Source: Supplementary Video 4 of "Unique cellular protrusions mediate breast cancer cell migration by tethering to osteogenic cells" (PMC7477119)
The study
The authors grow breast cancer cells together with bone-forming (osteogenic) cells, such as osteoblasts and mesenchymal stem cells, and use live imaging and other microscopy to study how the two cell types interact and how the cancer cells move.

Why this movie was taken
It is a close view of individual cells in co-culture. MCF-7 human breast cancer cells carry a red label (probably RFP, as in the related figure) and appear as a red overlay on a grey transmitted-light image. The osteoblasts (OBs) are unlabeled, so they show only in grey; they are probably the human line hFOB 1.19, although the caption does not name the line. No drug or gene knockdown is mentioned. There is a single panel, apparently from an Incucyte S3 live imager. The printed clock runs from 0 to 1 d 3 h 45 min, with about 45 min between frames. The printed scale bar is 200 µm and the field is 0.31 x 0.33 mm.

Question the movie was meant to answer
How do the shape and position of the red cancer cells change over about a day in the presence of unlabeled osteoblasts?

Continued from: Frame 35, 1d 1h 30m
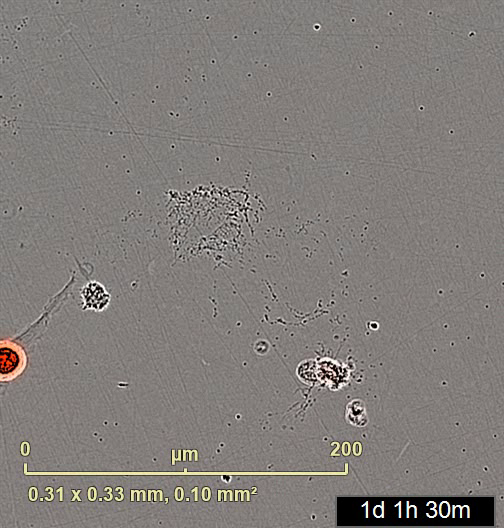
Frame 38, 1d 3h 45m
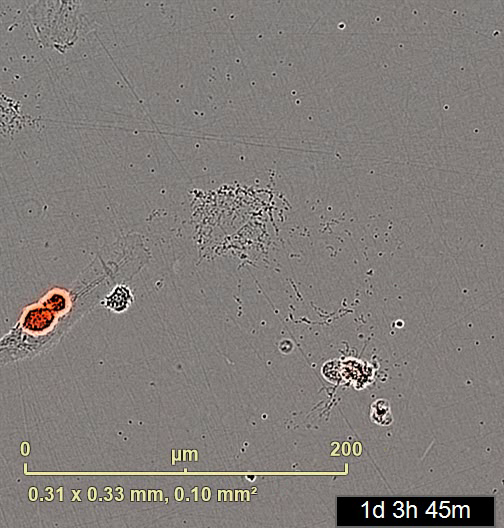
The osteoblast reverses once more and the MCF-7 cell comes back with it, apparently riding on its surface. By 1 d 2 h 15 the labelled cell has left view while the osteoblast's narrow tail begins to widen. By 1 d 3 h 0 the tail has opened into a thin lamella, and in the last 45 min it advances past the stationary granular body, ending roughly 35 µm beyond the old tip. Actin-driven spreading has therefore turned the rear into a front.

The returning label sits as two bright-rimmed, rounded lobes over that sheet, about 30 µm net from the earlier sphere relative to fixed debris. With no obvious protrusions of its own, the labelled material was probably carried, which supports adhesion to the osteoblast. If it is the same cell, the doublet makes mitosis possible, but rounding alone is weak evidence for it, because a tethered MCF-7 cell in Supplementary Video 5 rounds on an osteoblast and stays single for hours. No chromosomes or cleavage furrow were seen, and the clearly unequal lobes also allow a large bleb, an unequal late division or a second labelled cell picked up out of view.

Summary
An RFP-labelled MCF-7 cell and a few unlabelled cells, probably osteoblasts, share sparse ground. Each appears to move by actin protrusion, contraction and adhesion release, though no molecule was imaged. The MCF-7 cell starts as a spindle with a very long tail, which collapses by 9 h into a three-limbed cell held at the meshwork, the granular body and its free end. Until about 19 h its nucleus and cytoplasm shuttle between these anchors, with only about 20 µm net displacement by 18 h. One osteoblast separates from its partner and travels, while another rounds and blebs, probably dying by apoptosis. A third seems to carry off a small rounded body. The travelling osteoblast grows a tail toward the cancer cell, makes that tail its front at 18 h 45 and probably touches the cell by 20 h 15. As they separate at 22 h 30, a strand joins them, probably drawn from the cancer cell and later exceeding 50 µm. At 1 d 1 h 30 the MCF-7 cell moves about 75 µm along the strand's line and rounds. It leaves view, and a labelled doublet returns over the osteoblast by 1 d 3 h 45.

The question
The movie shows the changes clearly, and gives good but single-cell evidence for what osteoblasts contribute. The MCF-7 cell goes from a long-tailed spindle (0 h) to three-limbed (9 h), nearly bipolar (18 h), three-armed beside the osteoblast (22 h 30), then a sphere (1 d 1 h 30) and a rounded doublet (1 d 3 h 45). Its shape changes throughout, but large displacement comes after contact: the label ends roughly 80 µm from the starting nucleus, if it is the same cell. The frames from 22 h 30 to 1 d 1 h 30 best support physical linkage. The study's other movies help. In MCF-7 culture alone (Supplementary Video 1) cells also form crescents and thin arms, yet the population hardly leaves its starting area, so elongation does not need osteoblasts but long travel may. In Supplementary Video 5 another tethered cell lets go, rounds up on an osteoblast and is carried. The likeliest reading is that the cancer cell latches on and is moved by a motile neighbour. Causation in this movie remains open, because part of the path is unseen and force was not measured.

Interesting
1. A strand joins the cells from 22 h 30, sweeps past the granular body without breaking and precedes the jump at 1 d 1 h 30. Faint label along it at 1 d 0 h suggests a process pulled out of the cancer cell, as in Supplementary Video 3, where a labelled protrusion is drawn out by a departing osteoblast. I am fairly confident of the link and of its cancer-cell origin, but not of what bears the force. Membrane labels in both cells, faster imaging and laser cutting would test this, as would blocking cadherins or myosin.

2. The sphere and later doublet could mean detachment with a bleb, mitosis on the osteoblast, or a second cell. Rounding after release occurs without division in Supplementary Video 5, so I would not favour mitosis without more evidence. A histone reporter and a wider field would settle it.

3. The MCF-7 cell stays attached to the meshwork until about 19 h 30, and the osteoblast also anchors at its edge. Migrating mesenchymal stromal cells leave networks of retraction fibres and migrasomes to which blood progenitor cells attach [PMC9926842], so cell remnants here may likewise offer footholds that guide encounters; this is a guess. Staining for fibronectin, integrins and migrasome markers, then tracking cells on retained or stripped remnants, would test it.

